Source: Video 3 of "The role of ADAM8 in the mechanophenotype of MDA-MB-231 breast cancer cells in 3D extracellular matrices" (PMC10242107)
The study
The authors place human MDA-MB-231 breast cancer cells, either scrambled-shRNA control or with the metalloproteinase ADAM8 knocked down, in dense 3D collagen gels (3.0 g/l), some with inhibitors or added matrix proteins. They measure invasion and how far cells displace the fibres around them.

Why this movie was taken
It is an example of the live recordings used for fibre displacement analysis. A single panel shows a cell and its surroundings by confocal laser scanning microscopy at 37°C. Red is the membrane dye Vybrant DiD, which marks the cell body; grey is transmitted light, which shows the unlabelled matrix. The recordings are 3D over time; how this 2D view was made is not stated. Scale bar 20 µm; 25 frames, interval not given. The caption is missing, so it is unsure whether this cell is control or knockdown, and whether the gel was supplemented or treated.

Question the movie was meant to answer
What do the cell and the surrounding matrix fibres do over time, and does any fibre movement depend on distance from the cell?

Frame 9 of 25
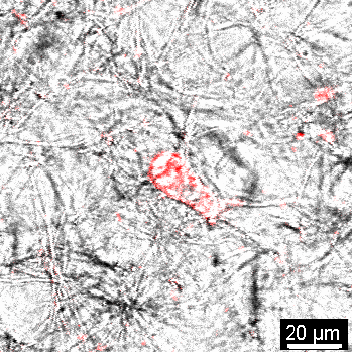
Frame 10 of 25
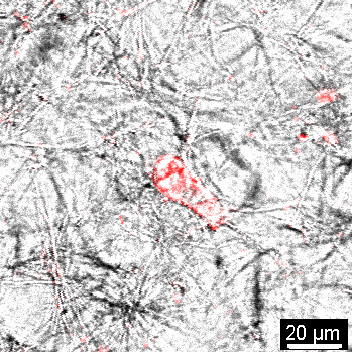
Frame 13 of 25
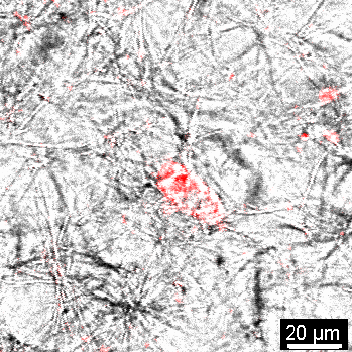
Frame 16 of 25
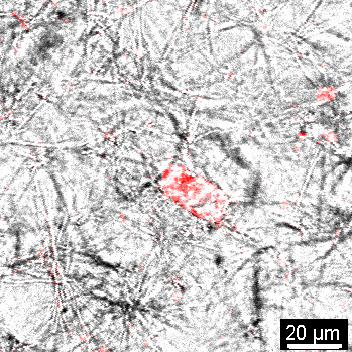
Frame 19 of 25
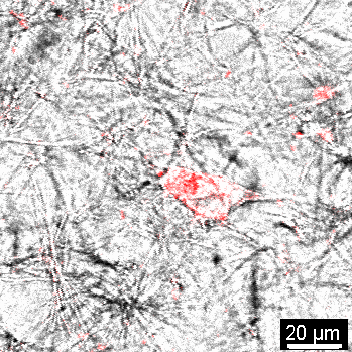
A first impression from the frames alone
The local network is held out of plane for about a dozen frames and snaps back within one frame when the corner releases. Seen: once the front tip covers the knot, the knot's fibre loses focus and a neighbouring arched fibre rises into view. In frame 21 the DiD-positive corner withdraws, and the straight fibre is sharp again while distant matrix keeps its focus. By frame 25 the knot lies near its original position. Inference: the cell bent or levered fibres mainly in z, almost elastically, so an in-plane displacement analysis would miss much of this local deformation. The sharp onset and release suggest an all-or-none grip. Frame 21 also acts as a natural unloading test of collagen in a living culture.

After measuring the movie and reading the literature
Cell corner pulls fibres, holds, then lets go
In one of four filmed breast cancer cells, a small patch of collagen fibres was pulled aside over about 25 minutes, held in a changed arrangement for about an hour, and switched back within one 5-minute frame, while its position recovered only in part.

A cell crossing collagen must load fibres and let them go. In one of four movies, one such cycle is visible at the leading corner of an MDA-MB-231 cell. The supplement identifies it as ADAM8-Ctrl in collagen with fibronectin, over 120 min, about 5 min per frame.

Three needed tests cannot be run: fibre height (no z-stack), adhesion (no marker), and repetition (0 of 3 other movies).

What is seen: in frames 9-20 a straight fibre loses about two-thirds of its contrast while an arched fibre beside it appears; at frame 21 both reverse. The abrupt change fills one patch, 16-23 µm from the cell mask. No control patch jumps at frame 21, so a splice or sudden refocus is unlikely. Locality is not absolute: patches above the cell change slowly over the same period. The state follows red membrane at the knot (rho -0.83, serially correlated).

The first interpretation is only partly right. Position loads gradually, 2.3 µm in plane from frame 4 to 8, before contrast switches over about two frames. So in-plane motion is substantial and 'mainly in z' is not shown. Slip begins at frames 18-20, against an all-or-none grip. By optical flow the step at frames 8-9 exceeds the release step. Contrast returns in one frame, but only about 24-44% of the loaded shift is back then and 58-74% by frame 25, relative to nearby marks; the held position is ambiguous. The leftover 0.55-1.0 µm is not evidence of plasticity, because a neighbouring comma-shaped fibre stays displaced after frame 21: the cell is still pulling. Hence this is not a clean unloading test.

The best explanation (about 70%) is that the corner pulls a junction, holds it and loses that one attachment, perhaps while shifting its grip to a fibre above. Against this, fibres move before visible contact and the straight fibre's shift is not aimed at the tip; pushing is not excluded. Adhesion and height change are inferred.

The paper describes 3D optical flow, so the criticism of an in-plane analysis does not apply. It reports higher displacement in this condition and plots population values; none of Figures 1, 3, 4 or 5 shows this event. Figure 2 and supplementary plots were not viewed.

The nearest paper opened, PMC9098560, already describes protrusions that pull fibres and let them relax. What remains is the timing of one strand in one cell: a new example of a known kind.

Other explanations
Probabilities overlap; several can hold together.
1. Grip moved to another fibre, not simple release: about 50%. For: the upper horizontal fibre bends to the cell from f18; the comma fibre stays displaced. Compatible with the main explanation.
2. Purely in-plane change of arrangement: about 20%. For: 2.3 µm in-plane motion and large flow at f8-9. Against: contrast falls to about a third and returns at once.
3. Steric pushing by the protrusion: about 20%. For: no adhesion marker; shift not aimed at the tip. Against: the comma fibre moves towards the cell; motion begins before contact.
4. Lens effect of the cell body: about 5% for the strand, which lies well outside the red area; not excluded for the knot beneath the tip.
5. Fibre cut or broken: about 5%. It reappears whole.
6. Global refocus at f21: about 2%. No control jumps; a slow small focus drift over the hold is not excluded, given the changes in the upper patches.

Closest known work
Nearest: PMC9098560 (opened by passages). Bladder cancer cells in collagen: protrusions push, anchor and pull fibres, with relaxation near protrusion ends and after rear detachment, measured as 3D displacements at 10 min lag. Same: the protrusion-led pull and relax cycle. Left as new: one strand's load, hold and return timing in an MDA-MB-231 cell.
PMC6414652 (opened by passages): stretch, adhesion failure, sudden recoil, also in 1 mg/ml collagen. Differs: trailing-edge release that throws the cell forward.
PMC6472805 (opened by passages): MDA-MB-231 in collagen, elastic and plastic parts separated by lysing the cell. Differs: full unloading, which this movie does not provide.
PMC5635002: abstract only. PMC6853323: opened, nothing relevant found with the words searched.

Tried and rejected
Splice, lateral drift and sudden refocus: the raw frame difference peaks at f20-21 (44.3), but control patches do not jump. Video2 hit: passing protrusion. A second abrupt change left of the cell after f3 was viewed and does not return by f25. The first other-movie search gave no output and was rewritten. Arch tracking in free frames hits its limit or matches at only 0.56-0.62, so total arch travel is not quoted. Withdrawn from my first version: that distant matrix is unchanged, that release is simply the sharpest step, that the residual shows viscoelastic recovery, and that the event is a clean unloading test.

